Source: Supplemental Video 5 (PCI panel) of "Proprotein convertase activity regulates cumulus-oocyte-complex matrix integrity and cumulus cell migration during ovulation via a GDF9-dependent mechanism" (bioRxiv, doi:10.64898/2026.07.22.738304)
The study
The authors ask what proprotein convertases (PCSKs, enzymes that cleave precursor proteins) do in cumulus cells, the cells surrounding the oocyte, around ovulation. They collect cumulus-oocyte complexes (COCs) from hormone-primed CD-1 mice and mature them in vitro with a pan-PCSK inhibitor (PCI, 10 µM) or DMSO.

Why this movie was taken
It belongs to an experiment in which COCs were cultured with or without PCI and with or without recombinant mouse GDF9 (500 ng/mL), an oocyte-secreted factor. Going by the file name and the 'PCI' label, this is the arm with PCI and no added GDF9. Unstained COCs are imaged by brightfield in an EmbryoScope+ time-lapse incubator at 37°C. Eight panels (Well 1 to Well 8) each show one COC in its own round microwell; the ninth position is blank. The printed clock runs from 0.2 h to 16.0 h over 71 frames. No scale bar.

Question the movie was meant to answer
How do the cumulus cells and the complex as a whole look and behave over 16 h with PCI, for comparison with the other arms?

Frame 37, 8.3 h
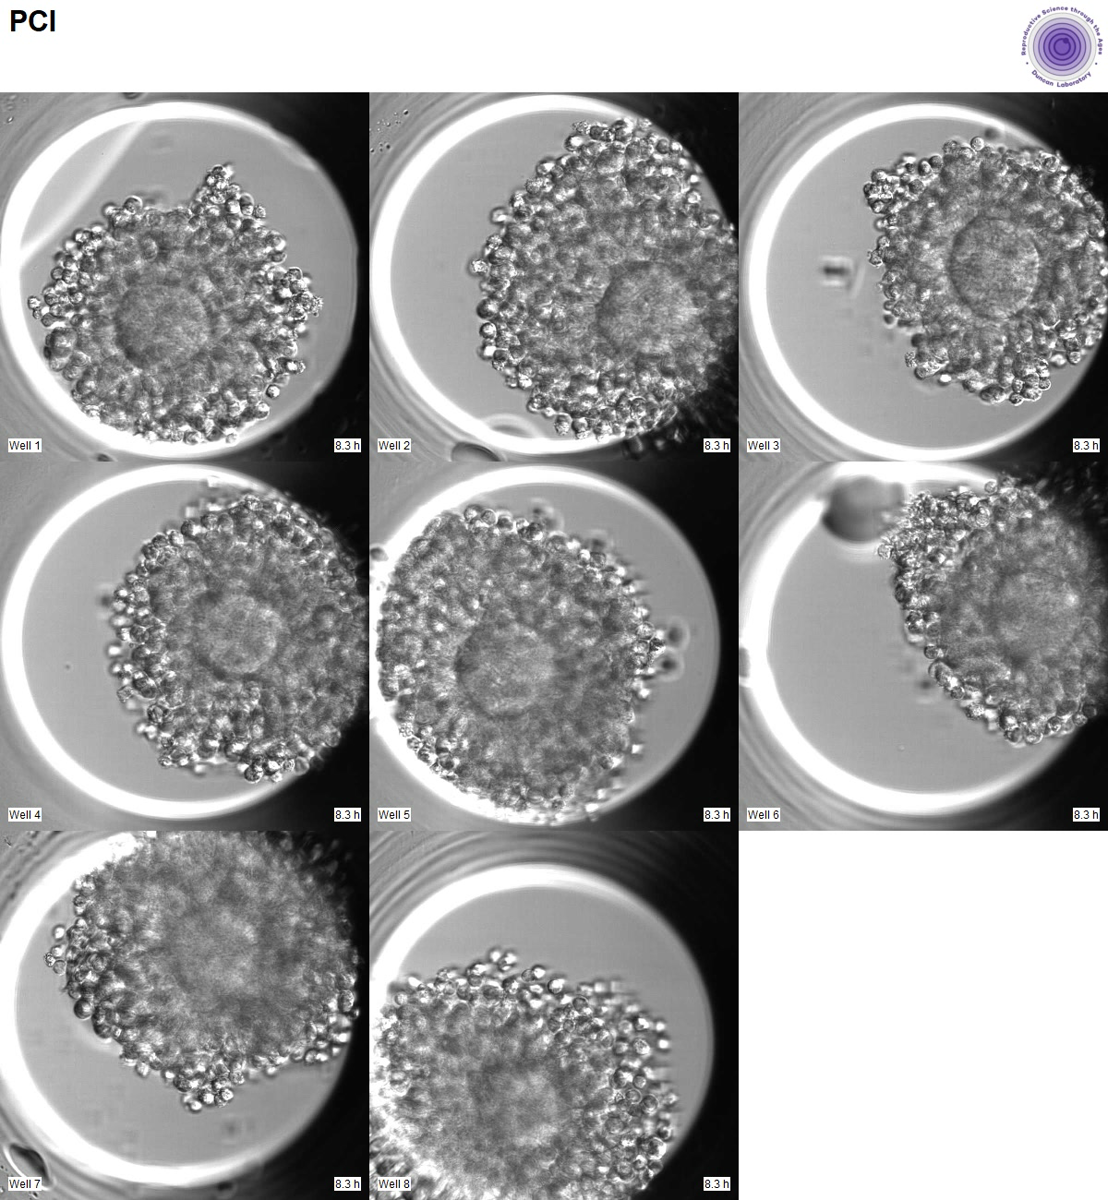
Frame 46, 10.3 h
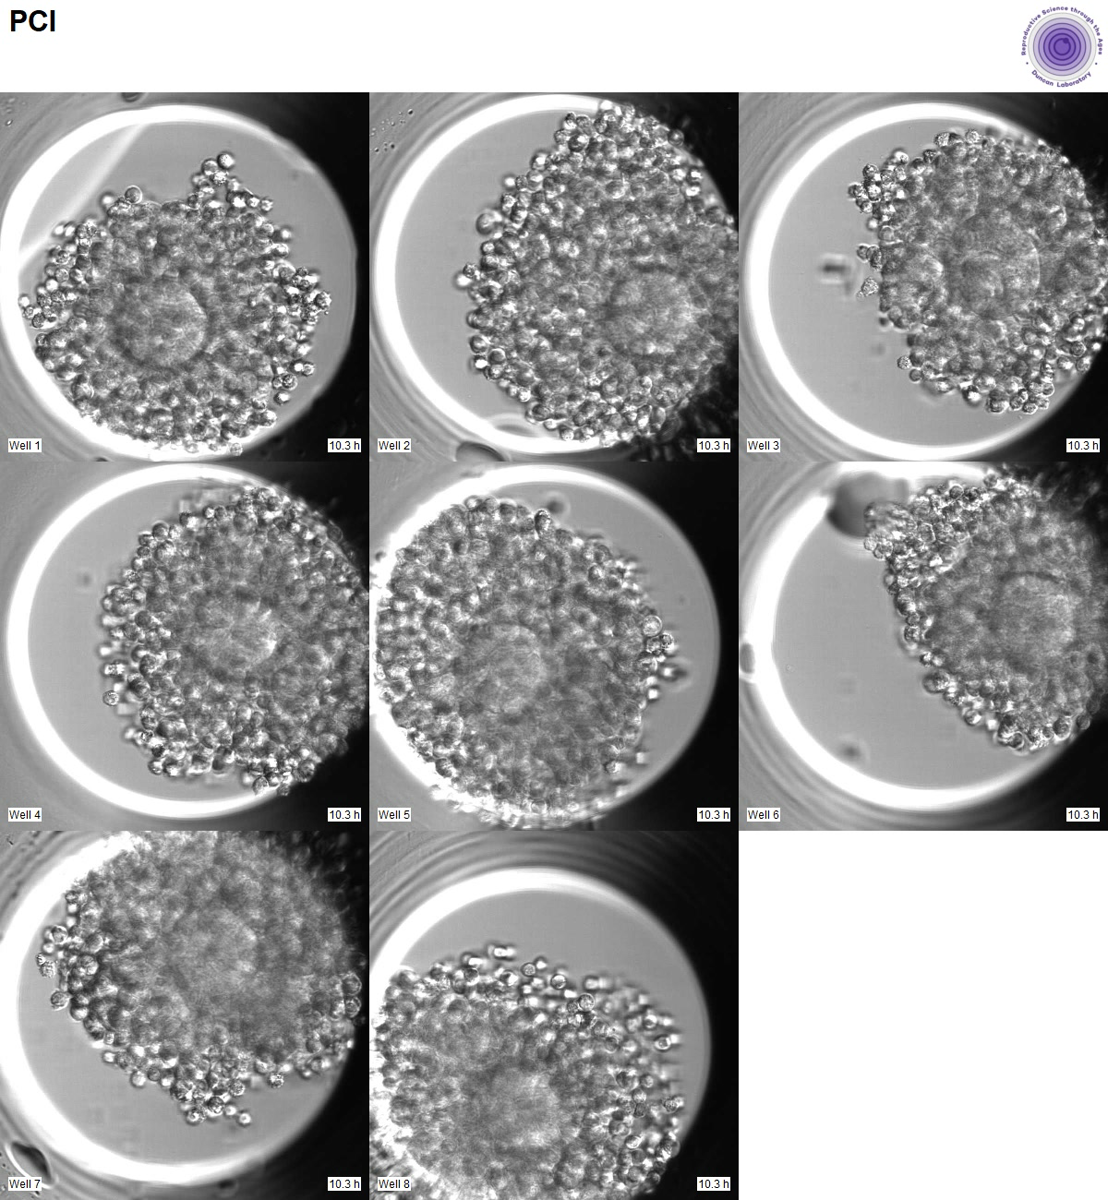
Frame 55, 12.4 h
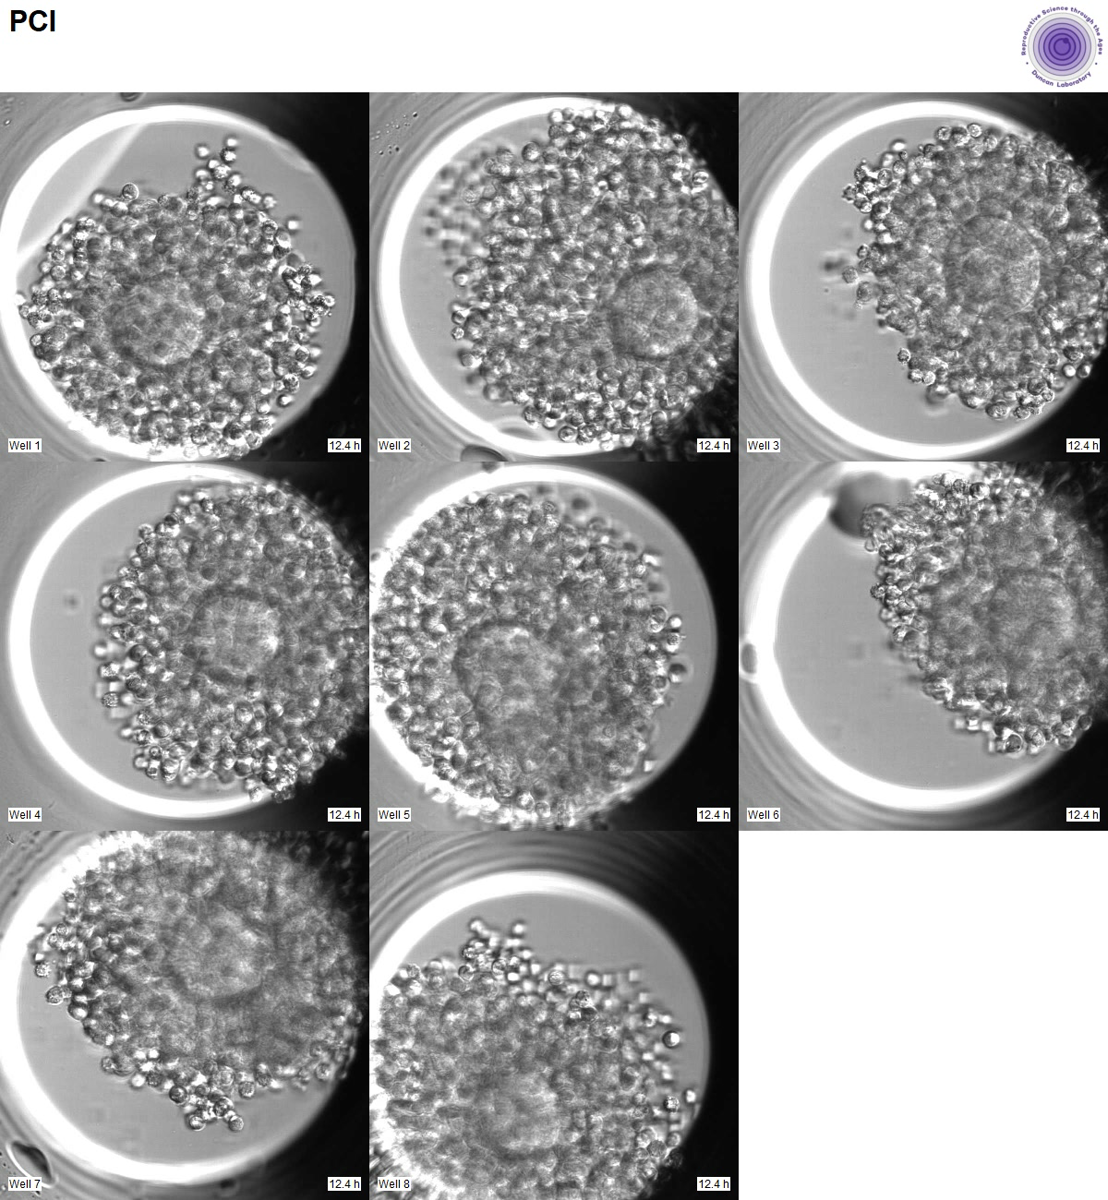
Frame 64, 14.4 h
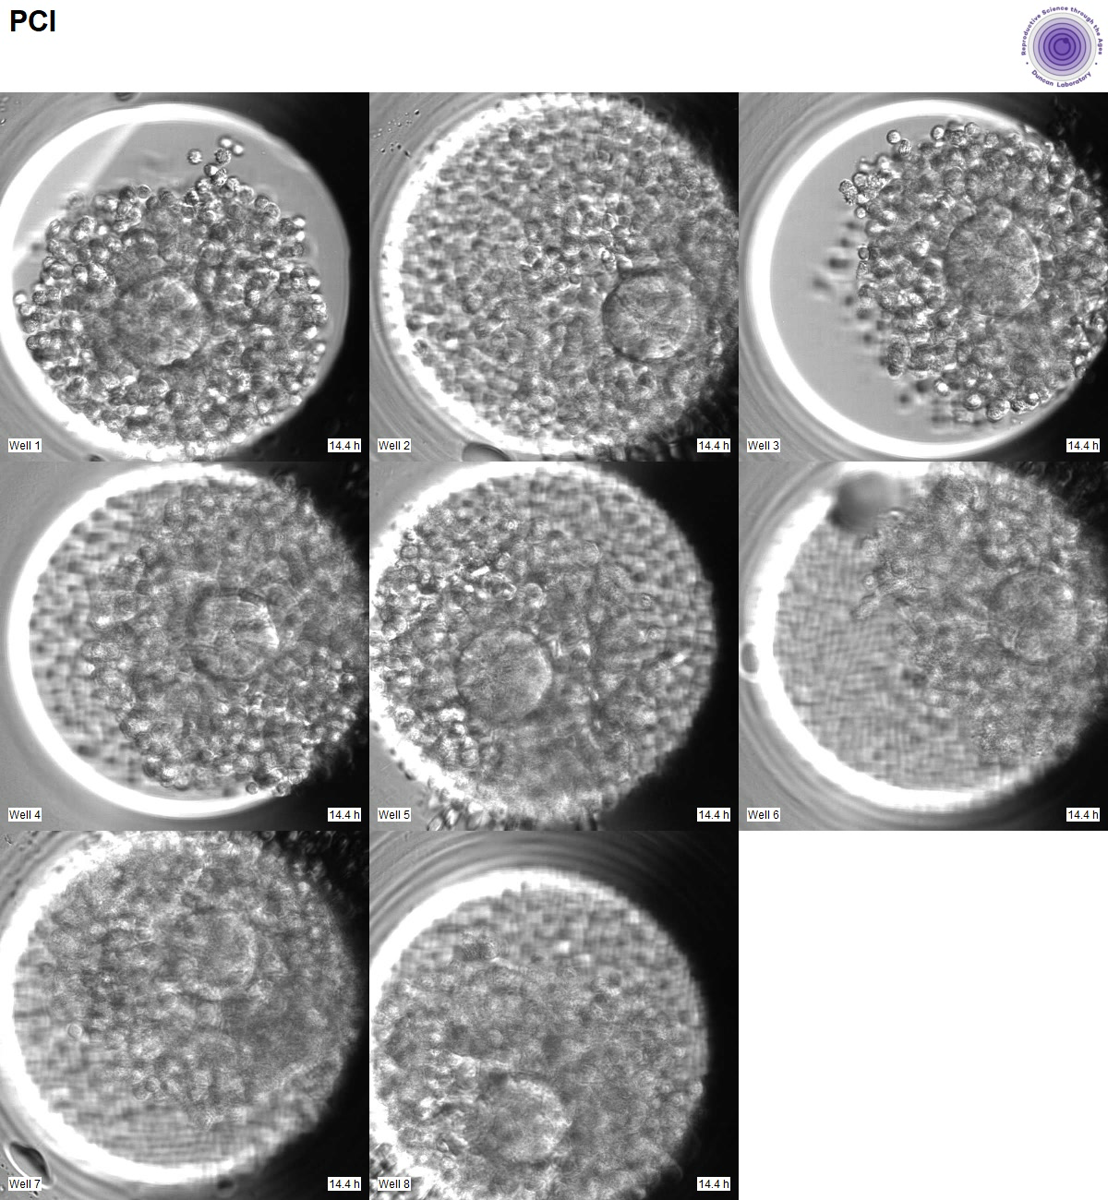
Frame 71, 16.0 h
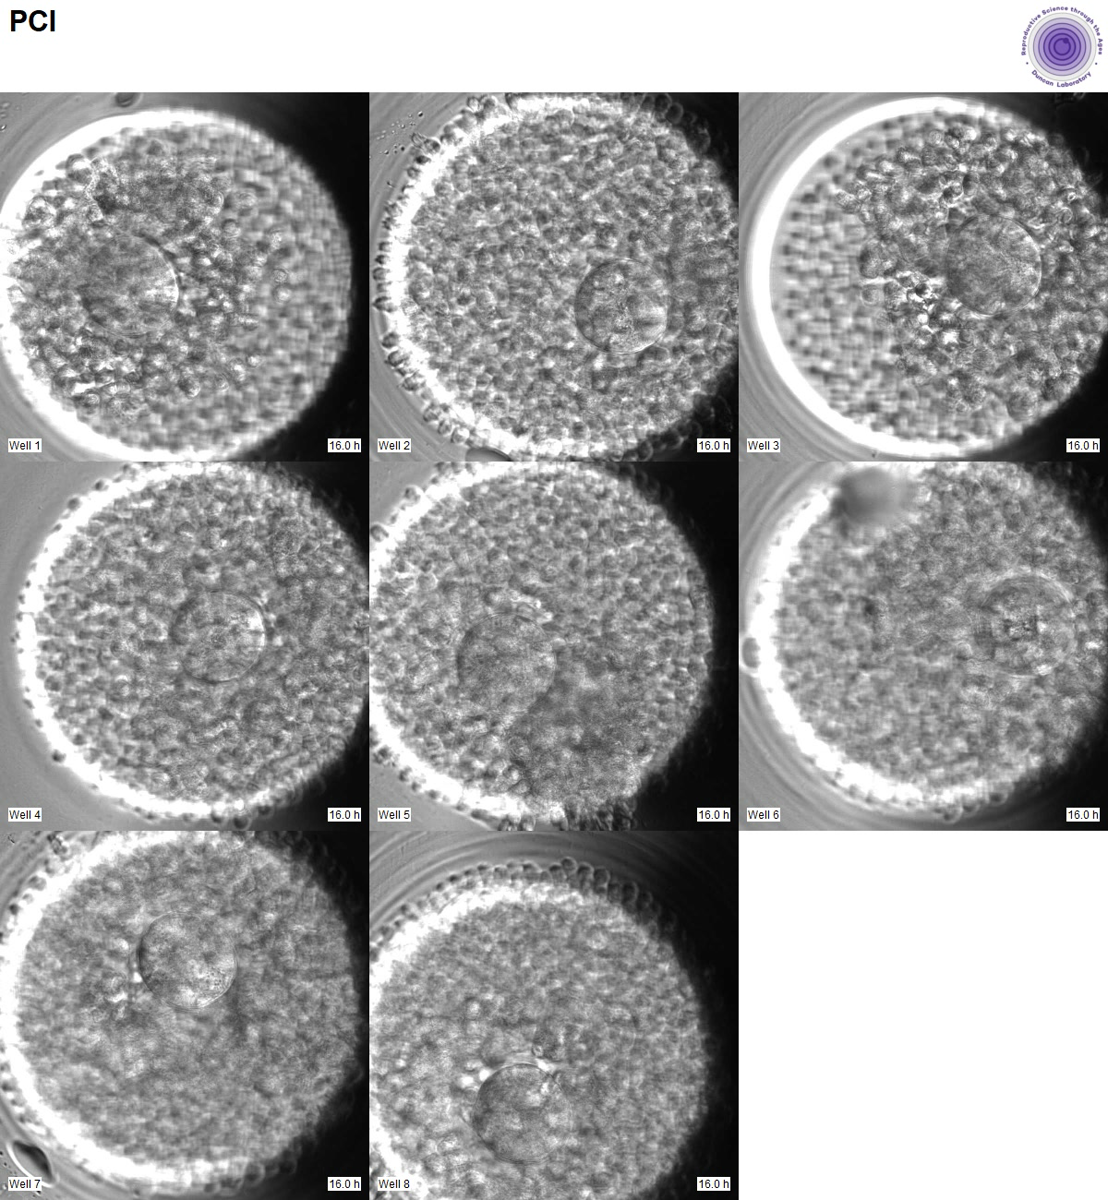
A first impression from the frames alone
Long slow expansion ends in a fast, staggered loss of form in every complex. For about 12 h the complexes widen gradually. Each then gives way to broadly spread cells, in most wells within about an hour: well 2 from 11.9-12.4 h, well 5 by 13.3 h, wells 6, 7 and 8 by 13.7 h, well 4 by about 14.4 h, well 1 by about 15.1-15.6 h and well 3 last. The stagger rules out a shared focus jump or bump. Earlier notes report cohesive sister arms, so this is a late failure and not a block of expansion. It is partly counterintuitive: convertases also activate matrix-cutting proteases such as ADAMTS family members, so inhibiting them might have been expected to preserve matrix. A threshold is my inference: cohesion may fail once crosslinks or cell contacts drop below what holds the mass up.

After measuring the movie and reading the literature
Inhibited egg complexes hold twelve hours, then collapse
With proprotein convertases inhibited, all eight mouse egg-cumulus complexes in this movie expand normally for about 12 hours and then, each at its own time, lose their shape as cumulus cells fill the well; the source paper already reports this late loss and its rescue by GDF9.

A mouse egg is ovulated inside a soft hyaluronan gel that its cumulus cells secrete. Here convertases are inhibited, and the first reader saw eight complexes expand slowly and then lose their form, one after another.

The observation holds in 8 of 8 wells. I measured how much of each well's initially empty floor became occupied. Until 11 h these complexes filled at about 0.05 of that area per hour, and at 11.5 h they did not differ from DMSO (p=0.69). The rate then rose to 0.17-0.62 per hour, with onsets from 12.2 h (well 2) to 15.1 h (wells 1 and 3). All lost at least 96% of the remaining space. None of 19 scorable wells in the DMSO, DMSO+GDF9 and PCI+GDF9 arms showed an onset; four were already full and cannot be judged. The second PCI movie repeats it less cleanly: onset in 10 of 14 scorable wells. Its control has 1 of 11, on a poor mask. Well 5 is the weakest case. The stagger and a rim that stays sharp exclude a shared focus jump.

The interpretation is partly supported. Late failure, not a block of expansion, is seen. Why is not tested in the movie. The paper finds less PTX3 and TSG-6 protein and gaps in the hyaluronan, although its amount at 12 h is normal after a deficit at 4 h. Complexes with too little PTX3 function also disperse by 16 h. A threshold needs stiffness measurements that nobody has made.

I also asked whether cells crawl outward, as the paper writes, or drop to the floor. In wells 2 and 6 they appear as a blurred sheet beside a sharper complex. But a control went against reading much into this: cells newly entering the field are as blurred in DMSO (7 of 8 wells) as in PCI (7 of 8). The paper's evidence for greater displacement and adhesion keeps migration open. A z-stack through onset would decide.

The main finding is not new. The paper states that detachment begins at 12 h, plots the velocity jump in Fig 1D, and gives a dose series in Sup Fig 1. Sup Fig 6A shows a PCI complex intact at 13 h and spread at 14 h. Fig 1F shows the released cells and Fig 7 the GDF9 rescue. Much of the staining the reader proposed is in Fig 5. What remains is the timing of each complex and its 3 h spread, a small addition. I score it low.

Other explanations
(1) Active migration of freed cells (the paper's wording) versus passive settling or slumping as driver of the fast fill: about 35% mainly migration, 30% mainly settling, 35% mixture. For migration: IGFBP5 up, PTK2B protein unchanged, larger displacement, more adhesion to fibronectin. For settling: in wells 2 and 6 new cells first appear as a blurred sheet beside a sharper complex. Against settling: newly occupied pixels are blurrier than the older complex in 7 of 8 PCI wells late (median ratio 0.75), but also in 7 of 8 DMSO wells (0.67), so blur is not specific to the collapse. Front steps of 12-25 px per frame, roughly 0.7-1.5 um/min on a scale inferred from a barely legible bar, are not cell speeds. (2) Enzymatic loss of HA (Cemip, PLAU up): about 35% as contributor; HA amount at 12 h argues against early bulk loss only. (3) Cell death: about 5%. (4) Focus or stage artefact: under 3%. (5) Normal late dissolution brought forward: about 20%; 8 h PCI transcriptomes resemble 12 h controls, but scorable controls do not collapse by 15.8 h. Figures for 2 and 5 can overlap with the main explanation.

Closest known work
Nearest: the source preprint 10.64898/2026.07.22.738304 (same text as PMC13419792), opened: same movie, late detachment, abrupt step, GDF9 rescue. Left as new: only the onset times of individual complexes and their 3 h spread. It also likens the phenotype to weak cumulus adherence in Bmp15-/-Gdf9+/- complexes (original not opened). PMC3507621, relevant passage opened: after 16 h of hormone treatment, complexes with too little PTX3 N-terminal protein release HA and their cells disperse, depending on dose and oligomer state; same end state and crosslinker logic, but an endpoint, without convertase inhibition or time course. PMC5796229, review, passages opened: Ptx3-null complexes make HA but cannot organise it; Tnfaip6-null cannot transfer heavy chains. PMC12306970, passages opened: N-cadherin antagonist lowers expansion at 12 h, a different failure. PMC10652338, abstract only: matrix integrity lost with age.

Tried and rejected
Shared focus jump: rejected by staggered onsets and a sharp rim. Same collapse in DMSO (the reader's refuter): 0 of 7 scorable DMSO wells; 1 of 11 Sup Video 1 Control wells crossed the threshold, on a poor mask. Early difference in expansion: not found at 11.5 h. Blur as a sign of a PCI-specific drop to the floor: not upheld, DMSO gives the same new:old ratio (0.67, 7 of 8 wells). Front speed as proof of passive settling: not decisive. ADAMTS preserving matrix: my word searches returned no discussion of it in the text (ADAMTS10/19 only listed in Sup Table 1); VCAN rises with PCI, cause untested. Threshold: not testable without mechanics. An earlier draft of this report gave 23 control wells; the correct scorable number is 19.

